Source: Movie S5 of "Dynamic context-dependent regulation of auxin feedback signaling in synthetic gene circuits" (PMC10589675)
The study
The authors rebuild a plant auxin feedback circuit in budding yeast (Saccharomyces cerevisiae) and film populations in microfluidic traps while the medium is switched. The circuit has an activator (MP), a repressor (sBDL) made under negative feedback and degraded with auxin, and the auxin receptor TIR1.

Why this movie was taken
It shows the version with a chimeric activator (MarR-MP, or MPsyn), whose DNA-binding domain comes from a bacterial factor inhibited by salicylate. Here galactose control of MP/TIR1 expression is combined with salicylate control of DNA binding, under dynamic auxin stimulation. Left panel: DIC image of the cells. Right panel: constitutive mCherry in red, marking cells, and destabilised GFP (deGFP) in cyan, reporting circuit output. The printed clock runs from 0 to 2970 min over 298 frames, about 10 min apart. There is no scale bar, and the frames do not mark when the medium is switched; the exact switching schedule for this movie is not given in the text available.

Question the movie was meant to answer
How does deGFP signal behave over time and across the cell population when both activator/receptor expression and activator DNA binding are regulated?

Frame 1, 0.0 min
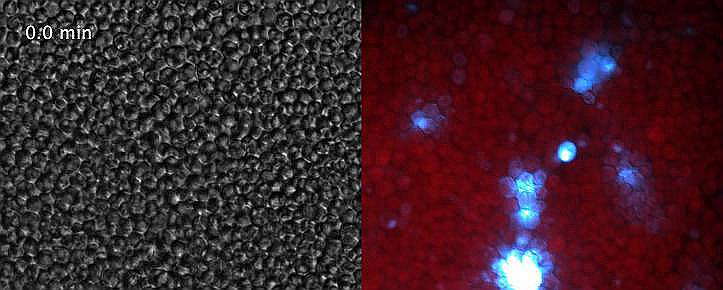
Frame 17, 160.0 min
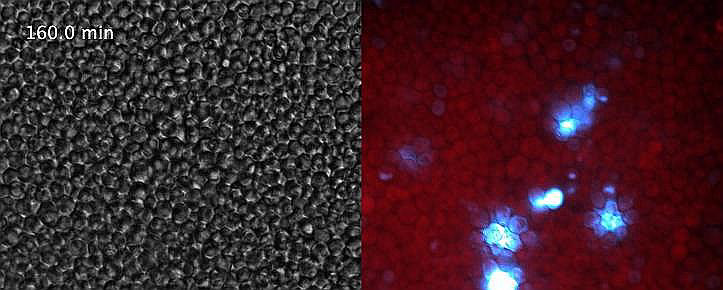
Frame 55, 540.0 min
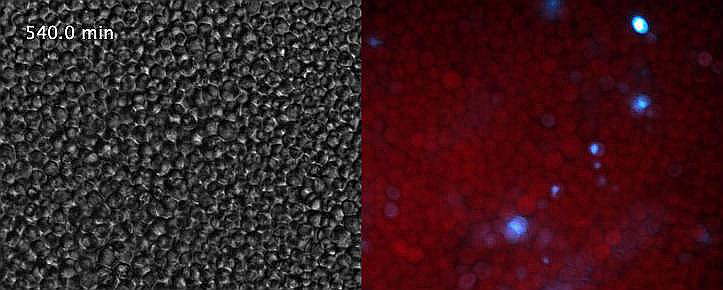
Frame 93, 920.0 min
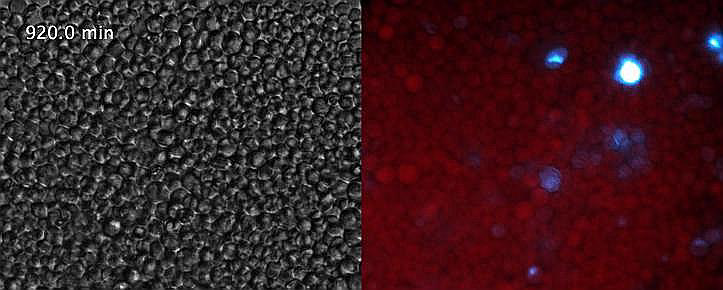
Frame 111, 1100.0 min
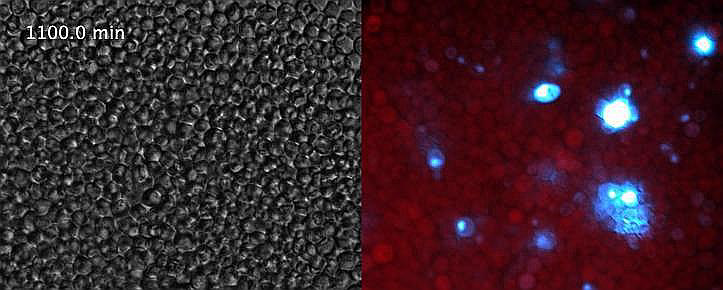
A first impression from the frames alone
A weak field-wide deGFP-channel rhythm of about 135 min keeps phase for nearly 50 h. Seen (frame-by-frame notes): the dim majority rises and falls together by several percent, with peaks near 30, 170, 310, 440, 570, 690, 830, 970 and 1100 min, then 1930, 2060, 2200, 2330, 2460 and 2720 min. mCherry and transmitted light do not follow. The late peaks fall where the early spacing predicts, even though the rhythm is faint at about 1400-1750 min. Inference: a clock that resumes in phase is probably external (pulsed medium, lamp or temperature control) rather than a free-running cell oscillator. If it is pulsed auxin, the apparently dark cells are reading the input. Another option is cell autofluorescence in this channel, such as flavins following a metabolic or nutrient cycle, which would not need the circuit at all. The similar relative amplitude in dim and bright regions keeps lamp fluctuation a serious rival.

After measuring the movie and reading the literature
Synchronous 135-minute GFP rhythm is the plotted response
Across nearly the whole field of yeast cells the green signal brightens and dims together about every 2.25 hours and keeps its beat for two days; this is real, and it matches the fast response to switched medium that the paper already plots in its Fig. 2G, although a lamp fluctuation cannot be ruled out from the movie alone.

The first reader saw a weak rhythm in the dim majority of yeast cells and asked whether medium, cells or lamp produced it. What cannot be tested comes first: this movie has no cell-free area, no switching log and no control strain, so the cause is inferred.

The rhythm itself is plain. Its period is 135 min. Of 35 tiles covering the field, 33 early and 32 late share its phase and exceed every comparison amplitude. In the dimmest half of pixels the swing is 8-9%, some twenty times or more that at 70-100 min; mCherry does not carry it, and transmitted light at most a trace. It dies out around 1550-1800 min and returns. Timing fitted to 11 early peaks predicts all 8 late ones within 14 min. That argues for an outside timekeeper.

Which one? Absolute swing grows with local brightness, so an additive autofluorescence rhythm is unlikely. But in unclipped green the relative swing is nearly the same at every brightness, and dark tiles match bright ones. This fits a multiplicative response to the medium, and it equally fits a fluctuating blue lamp. Against the lamp, none of the four other movies has the rhythm, although 8% injected into them is readily recovered; those are other experiments, so this is not conclusive. I favour the medium at about 68%, and the lamp at 15%.

The paper settles novelty. The legend ties Movie S5 to Fig. 2G, where the mean of 22 traps shows twelve peaks 134 min apart. With the plot shifted by 3 h, where its data begin, all 12 lie on the movie's first 12 peaks with a mean error of 0.19 h; 3.6% of shifts within a period do as well. The text says this combination speeds the response while keeping coordination, and Fig. 2H has its mode near 2 h. The same group had shown such forced synchrony with a simpler salicylate-auxin circuit (PMC8242030).

Several results count against a tidy story. The bar over Fig. 2G draws 2.0-h cycles, not 2.24 h; bars in other panels have other scales, so the pulse ratio is unverified. Individual traps vary, with phase differences up to about 240 min. The gap coincides with shifts in the other channels. Single-cell and flow-followed traces were too noisy to support a cell-level claim, so 'dark cells respond' remains untested against scattered light.

Verdict: observation confirmed; external timing well supported, its source inferred; already in the source paper.

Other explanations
(a) Blue LED or camera fluctuation, about 15%. For: near-constant relative amplitude, one phase, all traps share one lamp, and the paper's dEGFP/(dEGFP+mCherry) ratio would not remove a GFP-only fluctuation, so Fig. 2G does not exclude it. Against: 0 of 4 other movies; it would have to stop at 1550-1800 min and resume in phase; its match to a roughly 2-h programme would be chance. My earlier argument that flow-followed paths differ by brightness is weak: clipping and black level can produce it. (b) Autofluorescence or another direct effect of the medium (flavins, pH), about 10%. For: needs no circuit, explains dark cells. Against: an additive background gives equal absolute swings, but these grow from 0.4-0.6 to 10-13 units with brightness; a medium effect on GFP brightness itself would be multiplicative and is not excluded. (c) Free-running or coupled oscillator, about 3%. (d) Drift, focus, bleaching, splicing, about 4%: not in mCherry, at most a trace in DIC. (e) Scattered light from bright cells: not a rival for the rhythm, but a serious one for 'dark cells respond'; untested.

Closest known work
PMC10589675 (source, opened): the same rhythm, plotted as a population mean; nothing new remains except that dim regions (17 of 35 tiles below median brightness) carry about the same relative swing as bright ones. PMC8242030 (opened, passages; same group): yeast colonies with MarR/IacR salicylate-auxin receptors follow 10-h to 2-h chemical rhythms in near-perfect synchrony without coupling or intrinsic oscillation; same forcing principle, different circuit. PMC6303410 (opened, passages): flavin fluorescence cycles in unsynchronised single yeast cells; the autofluorescence rival in kind, but without a field-wide phase. PMC2935372: listing only, not opened.

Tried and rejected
Blob tracking gave 10 tracks of 42 or more frames; amplitudes 0.6-24%, phases scattered (vector length 0.63), and my saturation flag missed clipped blue, so they show no cell-level claim. Optical-flow paths: phase coherence 0.53-0.66 in six active windows and 0.07 in the gap, but 0.39-0.61 also at 105 min from short-window leakage; 9-25% of dim points ran opposite, and in the brightest class up to 7 of 10 did; not relied on. Cell-free background: none in this movie; boxes in S2-S4 were contaminated (means 30-63 units). An earlier statement that peak alignment could arise by chance one time in four is replaced by the computed 3.6%.

